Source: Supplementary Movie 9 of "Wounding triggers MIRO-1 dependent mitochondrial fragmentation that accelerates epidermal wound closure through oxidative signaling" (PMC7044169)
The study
The authors wound the epidermis of living late L4 or young adult C. elegans with a laser or a needle, film the mitochondria around the injury, and test which genes and signals influence their response and wound closure.

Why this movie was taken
Mitochondria and microtubules are closely associated in the unwounded epidermis, so both were filmed together through wounding. The animal appears to be wild type (no mutant is named in the label); the wounding method is not stated for this file, but is probably a laser. GFP::tbb-2 (tubulin) marks microtubules and mito::crimson marks mitochondria, both expressed in the adult epidermis. Top left: mitochondria, grey. Top right: microtubules, grey. Bottom left: merge, mitochondria red and microtubules green. Bottom right: strain label and clock. There are 28 frames; the clock runs from 00:00 to 02:15, read as min:s, so about 5 s per frame. The scale bar is probably 10 µm, as in the related figure.

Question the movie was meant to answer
Do mitochondria and microtubules change after a wound, and if so when and where does each change, relative to the other?

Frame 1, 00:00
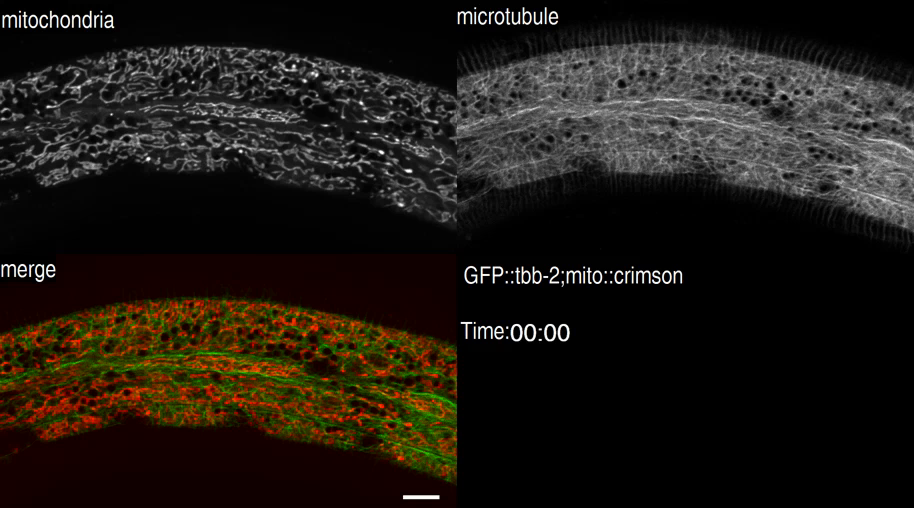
The tissue is the worm's skin, mainly hyp7, a large syncytium whose nuclei share one cytoplasm beneath the collagen cuticle. With no cell borders inside it, a puncture opens a membrane that must be resealed by the syncytium itself. From other work, epidermal wounding triggers a rapid Ca2+ rise and then actin recruitment to the wound; mitochondria can take up Ca2+ and produce reactive oxygen species, while microtubules can anchor or transport them. The experiment asks whether injury alters the two together or separately.

At 00:00 the epidermis looks unwounded. Mitochondria, marked by mito::crimson, are mostly long, curved and sometimes branched tubules, with a few bright compact bodies, so there is no local fragmentation. GFP::tbb-2 shows a continuous microtubule meshwork through the thick lateral epidermis, with lengthwise bundles along the midline flanking aligned mitochondria, probably at the seam. At both margins, microtubules form regular circumferential bundles almost without mitochondria, probably where epidermis thins over body-wall muscle. Both markers leave round gaps, probably lipid droplets or other vesicles, with larger ones possibly nuclei; these are baseline features, not wounds. The two networks interweave closely, but proximity at this resolution does not prove attachment.

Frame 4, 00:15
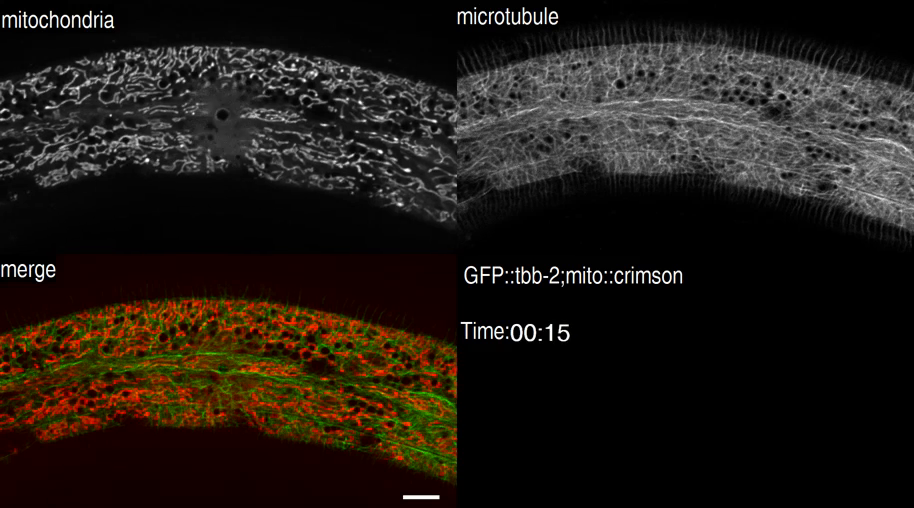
The epidermis is wounded between 00:10 and 00:15, and the mitochondria at the site lose their form within that single 5 s step, after a steady baseline. Around a roughly 3 µm dark spot at the midline, probably the puncture, mito::crimson changes from sharp tubules to a diffuse haze about 15–20 µm across. Because the signal spreads rather than simply disappearing, bleaching alone does not explain it; mitochondria probably ruptured or became permeable and released the marker into the shared cytoplasm, though breakage into pieces too small to resolve could contribute. Injury itself or a very fast Ca2+ or osmotic shock could be responsible, and 5 s sampling cannot separate them.

The microtubules' response cannot be read yet: the GFP::tbb-2 panel at 00:15 repeats its 00:10 image, with intact bundles and no puncture. Those sharp filaments describe the epidermis before injury, so they do not show that mitochondria fail while microtubules hold. Beyond the haze, mitochondria remain mostly tubular, so their first response is local.

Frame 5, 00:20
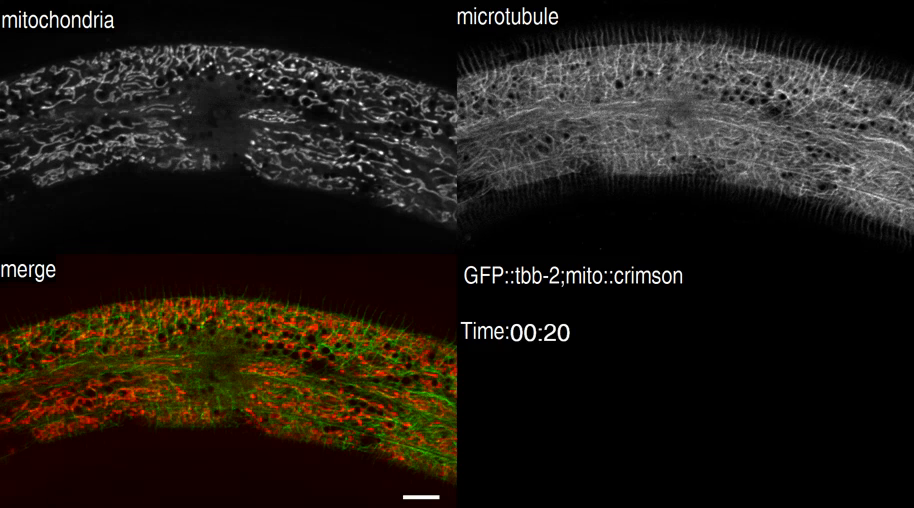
The microtubules at the wound are already losing their order in the first tubulin image taken after the injury. GFP::tbb-2 bundles that crossed the site before wounding have blurred into a diffuse patch about 10–15 µm across, while filaments persist farther out, including some within the mitochondria-poor zone. Since no tubulin image falls between wounding and this one, microtubule damage could have begun together with the mitochondrial damage; what is visible is that mitochondria have lost their form over a wider area than microtubules so far. Because tubulin signal remains as haze, local depolymerization into soluble tubulin is plausible, perhaps driven by Ca2+ entering through the wound. The midline bundles also look softer away from the wound, so a small tissue or focus shift may contribute.

The mito::crimson haze has dimmed and the zone without tubules is clearer, as expected if released marker is diffusing through the syncytium or leaking out. Mitochondria bordering the zone look shorter and more bead-like, especially on one side along the body axis, suggesting that fragmentation is beginning beyond the initial damage; more distant ones stay tubular. The round puncture is no longer distinct, but that alone does not show resealing.

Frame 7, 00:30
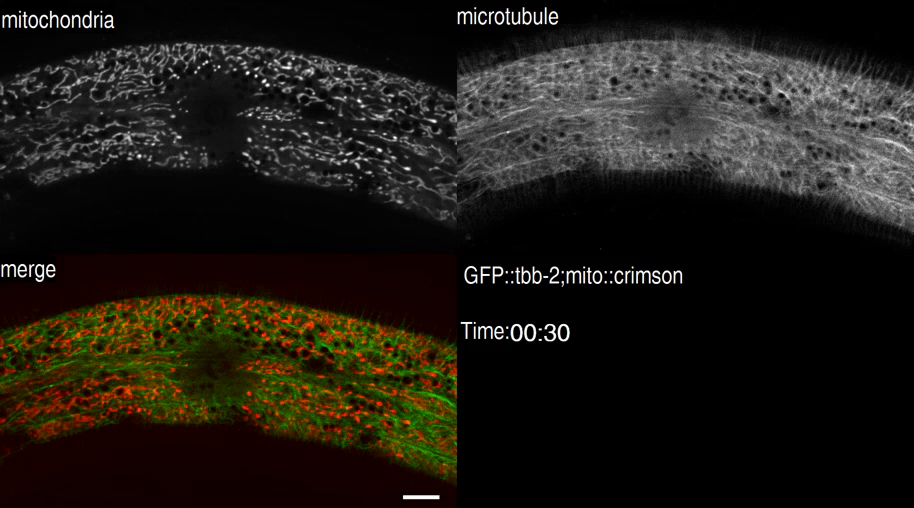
The microtubules at the wound continue to disassemble, and their loss is catching up with the mitochondrial damage. At 00:20 GFP::tbb-2 showed only a small blurred patch; by 00:30 a nearly filament-free zone about 15–20 µm across roughly matches the mitochondria-poor zone, and the midline bundles fade out at its edge. The remaining diffuse tubulin signal fits depolymerization spreading outward, probably driven by Ca2+, though severing or leakage could contribute. The circumferential bundles blur along both margins of the animal, probably from a focus shift, but midline bundles away from the wound stay sharp, so the loss at the wound is probably real.

Mitochondria around the zone are breaking up or rounding further, with more short rods and rows of beads on both sides of the wound. Many beads keep the alignment of the former tubules, suggesting change in place rather than transport. Microtubules persist among them, so this fragmentation does not require complete local microtubule loss. The damaged zone shows no clear refilling by either network.

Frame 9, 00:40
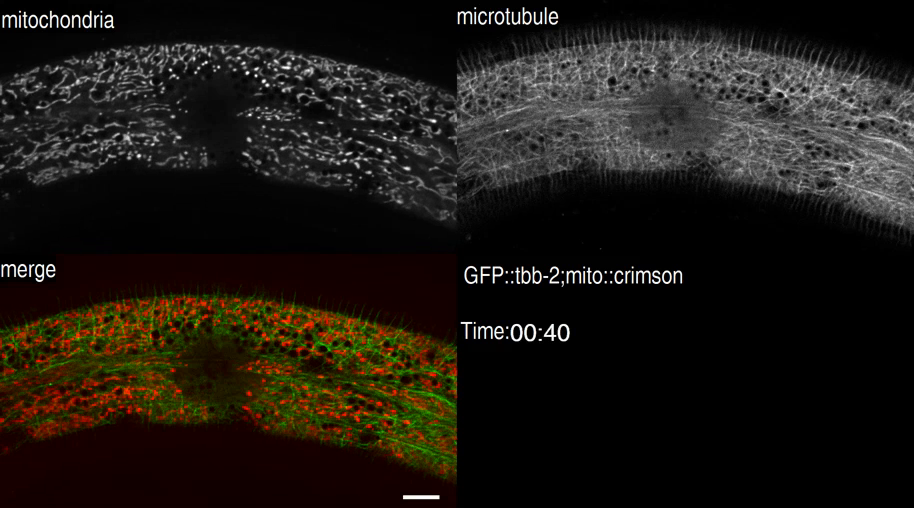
Microtubule loss sharpens around the wound while mitochondrial fragmentation spreads outward. By 00:40 the remaining GFP::tbb-2 filaments near the puncture have given way to an even haze in a disc about 25 µm across, with a clearer edge than at 00:30. Most of this sharpening occurs by 00:35. The circumferential bundles at both margins are crisp again, supporting a focus shift at 00:30 and making the loss at the wound more convincing. Round vesicles remain visible within the haze, so the cytoplasm has not simply emptied; tubulin is probably depolymerized but retained. A few faint, straight lengthwise lines still cross the disc, possibly resistant seam-associated microtubules or signal from cuticle ridges.

The central mitochondrial gap barely changes, but mitochondria 20–30 µm from the puncture now break into rods and beads, largely in place. Many of them lie among intact filaments, so a signal that reaches beyond the microtubule damage, possibly Ca2+, probably drives this. Neither network shows recovery.

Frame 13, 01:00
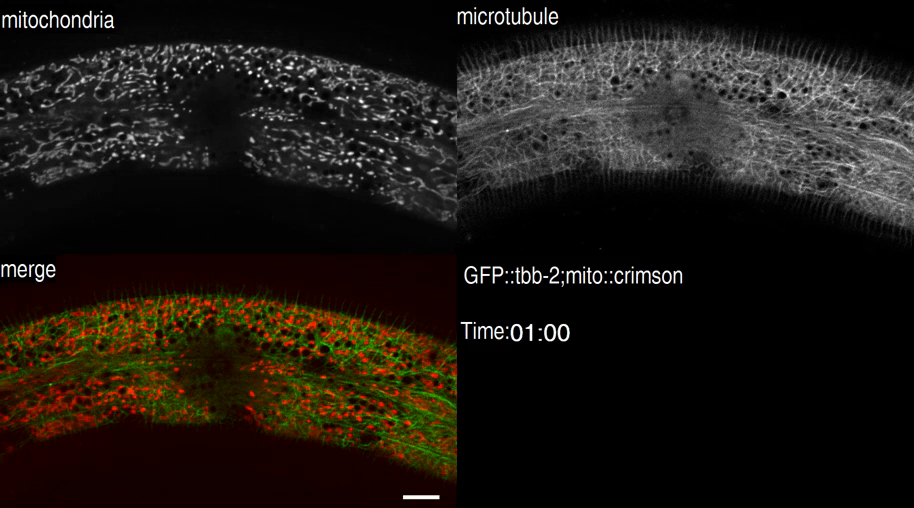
Both kinds of damage are still spreading. The filament-free GFP::tbb-2 disc extends farther along the body axis, to about 30–33 µm, while the gap in mito::crimson barely changes. Bead-like mitochondria therefore now sit in tubulin haze without visible filaments, yet hold their places, so they probably do not need an intact local network to stay put. Continued depolymerization is likely, but a slight focus change could exaggerate the spread.

Mitochondria break up well beyond the disc: those 20–30 µm from the puncture are now mostly rods and beads, and tubules 30–40 µm away are shortening, still among filaments. The outward progress suggests a signal moving through the syncytium, not only direct injury.

Within the disc, a faint dark ring about 5–7 µm across becomes slightly clearer around the puncture. It may be membrane or other repair material that excludes tubulin, or simply the wound's scar; neither is labelled. A rounded patch of brighter haze near the disc's edge lies about where mitochondria encircled an oval area before wounding, so it is probably an epidermal nucleus exposed as filaments around it disappear. Neither network refills the wound.

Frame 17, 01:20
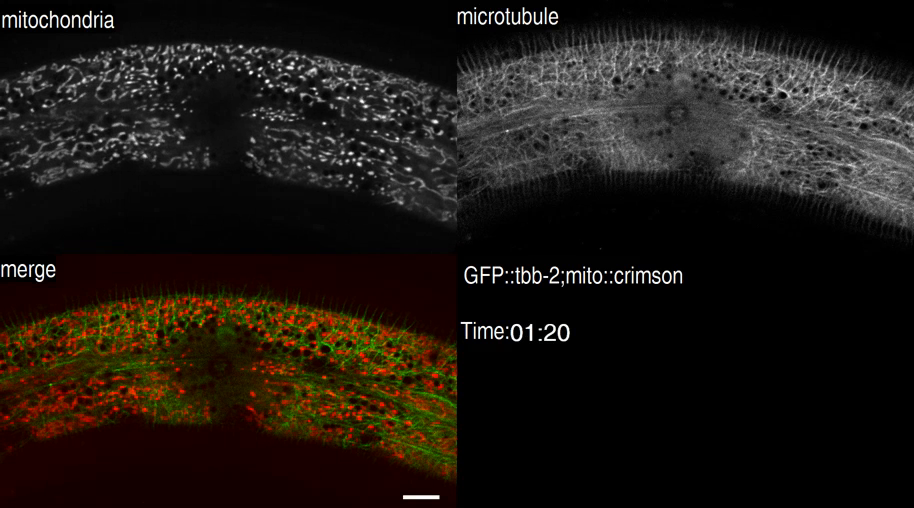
The damage keeps spreading, with microtubule loss slowing and mitochondrial fragmentation reaching farther. The filament-free GFP::tbb-2 disc lengthens slightly along the body, to about 36 µm, while filaments at its border show no inward growth. The slower advance may mean that the Ca2+ signal is fading or that membrane resealing has reduced the influx, though neither is measured here.

Mitochondria 30–40 µm from the puncture lose most of their remaining long tubules and become short rods and beads in place, among persisting filaments. Those beside the gap stay fragmented, without entering it or clearly re-fusing, so local recovery has not begun.

The dark ring around the puncture keeps its depth and width but now encloses a slightly brighter centre. In other work, membrane domains reorganize at laser wounds in this epidermis within 15–30 s, whereas actin arrives after 2–4 min and forms a defined ring after 5 min (PMC7043892). Membrane repair material therefore fits a ring seen about a minute after injury better than actin does, although both are unlabelled.

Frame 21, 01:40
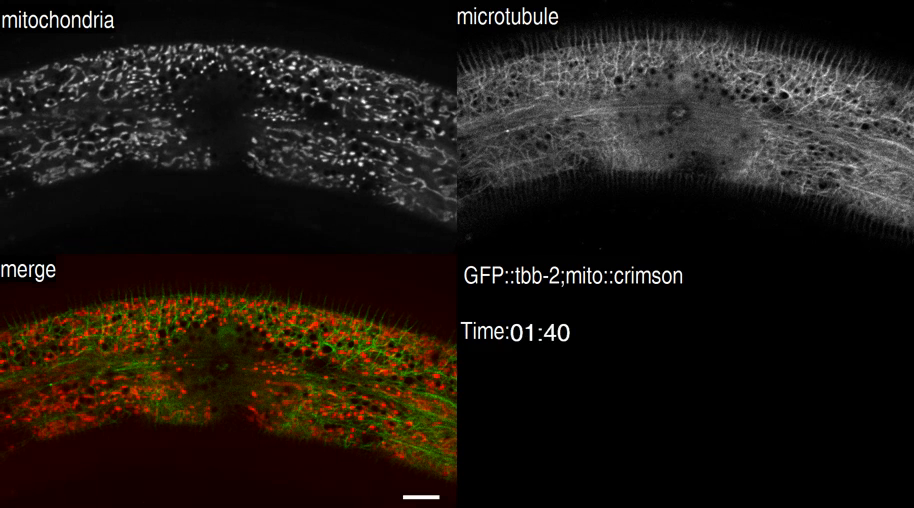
The epidermis is still deteriorating at the edges of the damaged region. The microtubule-free disc widens again, to roughly 40 µm along the body, with no filaments regrowing into it; a small tissue shift at about 01:30 may exaggerate the step. Its GFP::tbb-2 haze does not fade, so depolymerized tubulin is probably retained, as expected if leakage is limited. Fragmentation also progresses farther out: more than 40 µm from the puncture, some tubules break into beads while others remain long, and mitochondria nearer the wound stay as rods and beads without entering the gap. The signal that breaks mitochondria therefore acts well beyond the visible microtubule loss.

At the puncture, an irregular core brightens inside the dark ring, which stays about 7 µm wide and does not visibly close. The ring still fits repair material, possibly membrane, that excludes tubulin. The core could be tubulin, short microtubules or an autofluorescent scar; such scars form at once in other laser wounds of this tissue (PMC7043892), so gradual brightening fits less simply. The rounded bright patch near the disc's edge has held its shape and place, as a nucleus would.

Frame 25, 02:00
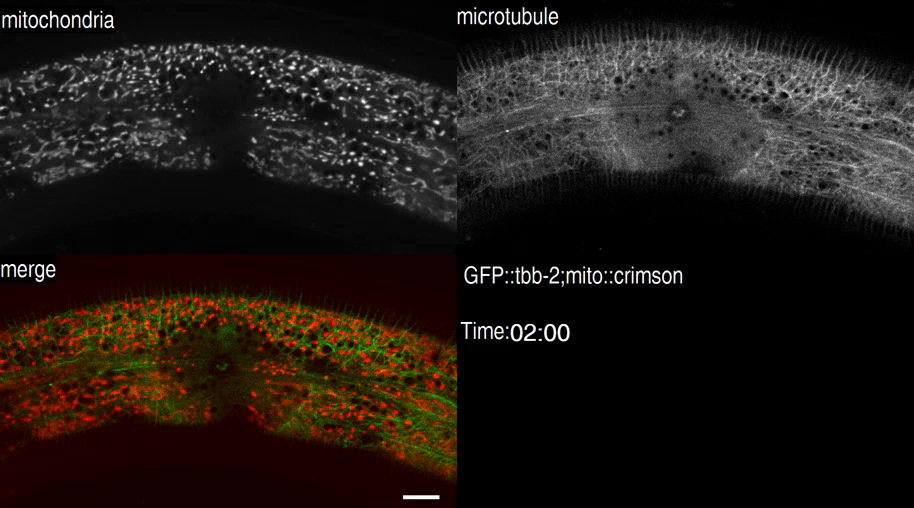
The microtubule damage now holds steady, with no recovery in either network. The GFP::tbb-2 disc keeps its outline at just over 40 µm, and filaments at its border, including the bright tuft on one side, do not grow in. Because tubulin haze still fills the disc, shortage of subunits is probably not what blocks regrowth. Assembly may instead be suppressed by lingering Ca2+ or other signals, or the local minus-end anchors may be lost; in other work, epidermal microtubules in this worm grow from non-centrosomal sites. A slight overall dimming of tubulin probably reflects bleaching.

The dark ring at the puncture stays about 7 µm wide without visible closure, while its core keeps brightening, so material or autofluorescence is still building up inside a stable boundary. The faint lengthwise lines and the rounded bright patch also persist.

Mitochondria within about 40 µm of the wound remain beads and short rods in place, and farther out only a few more tubules break, so fragmentation is slowing but outlasts its rapid onset over these two minutes.

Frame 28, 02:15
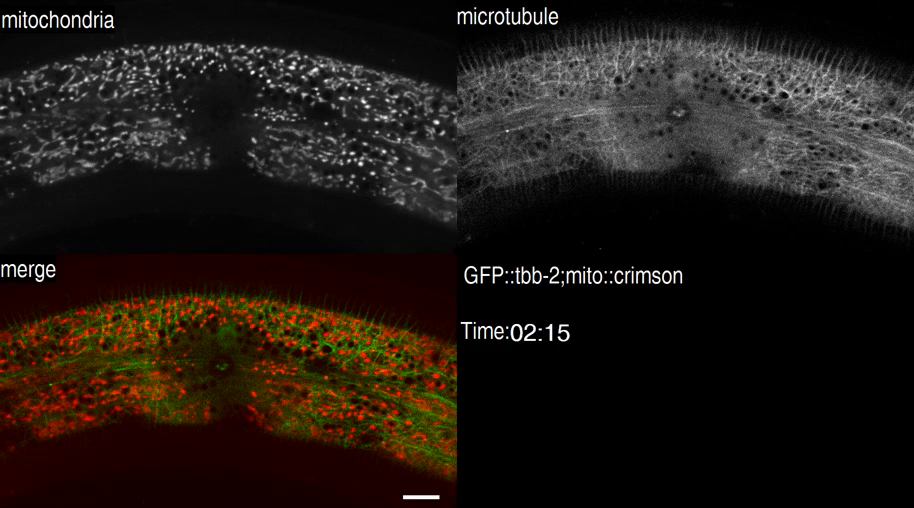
The wounded epidermis stays in its damaged state to the end of the movie, with neither network recovering. The GFP::tbb-2 disc keeps its haze, and no filaments clearly regrow into it. The bright tuft at its border softens by 02:10, which could mean slight further microtubule loss there, but the circumferential bundles along that margin change in clarity at the same time, so a small focus shift is at least as likely. The ring at the puncture holds its size while its core brightens a little more, and wound closure is not visible here. A faint shape like the core appears in the mito::crimson channel, which favours autofluorescence without ruling out tubulin. Mitochondria around the gap remain beads and short rods in place.

Over the whole movie, mitochondria lose their form across the wound site within one 5 s step, whereas microtubules clear over about 25 s and then over a wider area. Which network is first affected is not resolved, because no tubulin image exists from the first post-wound moment. Mitochondrial fragmentation spreads farther than microtubule loss, so visible microtubule collapse is not needed for it; both may respond to a shared injury signal such as Ca2+, which this movie does not test.

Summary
The worm's skin is a syncytium, so damage at one point can spread through shared cytoplasm. At 00:00, tubular mitochondria interweave with a dense microtubule network. The wound arrives between 00:10 and 00:15, and within that step mitochondria at the site lose their form and mito::crimson becomes haze, probably from rupture or permeabilization. The tubulin panel at 00:15 repeats the 00:10 image, so the first post-wound view of microtubules is at 00:20, when a patch about 10–15 µm across is already blurred. Microtubules clear around the puncture by about 00:40, leaving diffuse GFP::tbb-2 that suggests depolymerization. The filament-free disc then grows from about 25 µm along the body at 00:40 to 30–33 µm at 01:00 and roughly 40 µm at 01:40, and stops. Meanwhile mitochondria fragment outward, largely in place: 10–20 µm from the puncture by 00:30, 20–30 µm by 01:00, 30–40 µm by 01:20, and partly beyond 40 µm later. A ring about 7 µm wide surrounds the puncture while its core brightens. Neither network recovers by 02:15, and closure is not visible. Ca2+ entry is a plausible shared trigger, but it is not measured.

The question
Both networks change. The movie answers where fairly clearly, but the order of onset is not resolved: mitochondria are altered by 00:15 and microtubules by 00:20, with no usable tubulin image between. In the companion movie of a *miro-1* mutant, filmed every 2 s, both networks change within the same step. What does differ is speed and reach. Mitochondria lose their form across about 15–20 µm within 5 s, while microtubules clear from that zone over about 25 s. Microtubule loss then outgrows the mitochondrial gap, and mitochondrial fragmentation reaches farther still, among persisting filaments. Visible microtubule collapse is therefore not required for distant fragmentation, but whether one network affects the other at the centre, or both answer one signal, remains open. This is one wounded animal; in the companion unwounded movie of the same markers, both networks keep their form for about 4 min, so imaging alone is an unlikely cause.

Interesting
1. Mitochondria show two responses: abrupt loss of form at the centre and beading that spreads outward for more than a minute. This could mean direct rupture inside and a travelling signal outside. In other work, wound-induced fragmentation in this tissue needs Ca2+ and MIRO-1 but not DRP-1 (PMC7855202). The pattern is clear; whether the spread here follows Ca2+ is uncertain. Co-imaging Ca2+, matrix and outer-membrane markers in wild type and *miro-1* mutants would help separate the two.

2. A tubulin-poor ring is visible by about 00:40, and its core brightens to the end. Membrane suits this timing better than actin, which arrives minutes later in other work (PMC7043892). The core may be tubulin or scar autofluorescence, since a faint similar shape appears in the mitochondrial channel. I am fairly sure the core brightens, but unsure what it is. Membrane and actin markers, plus wounding worms without GFP, would test this.

3. Diffuse tubulin remains, yet filaments do not regrow, and faint lengthwise lines cross the disc. Assembly may be suppressed locally, and some microtubules may be stabilized; the lines could also be cuticle ridges. Moderate confidence in retention, low in cause. EBP-2 comets, photobleaching recovery, acetylated-tubulin staining and longer imaging would distinguish these.

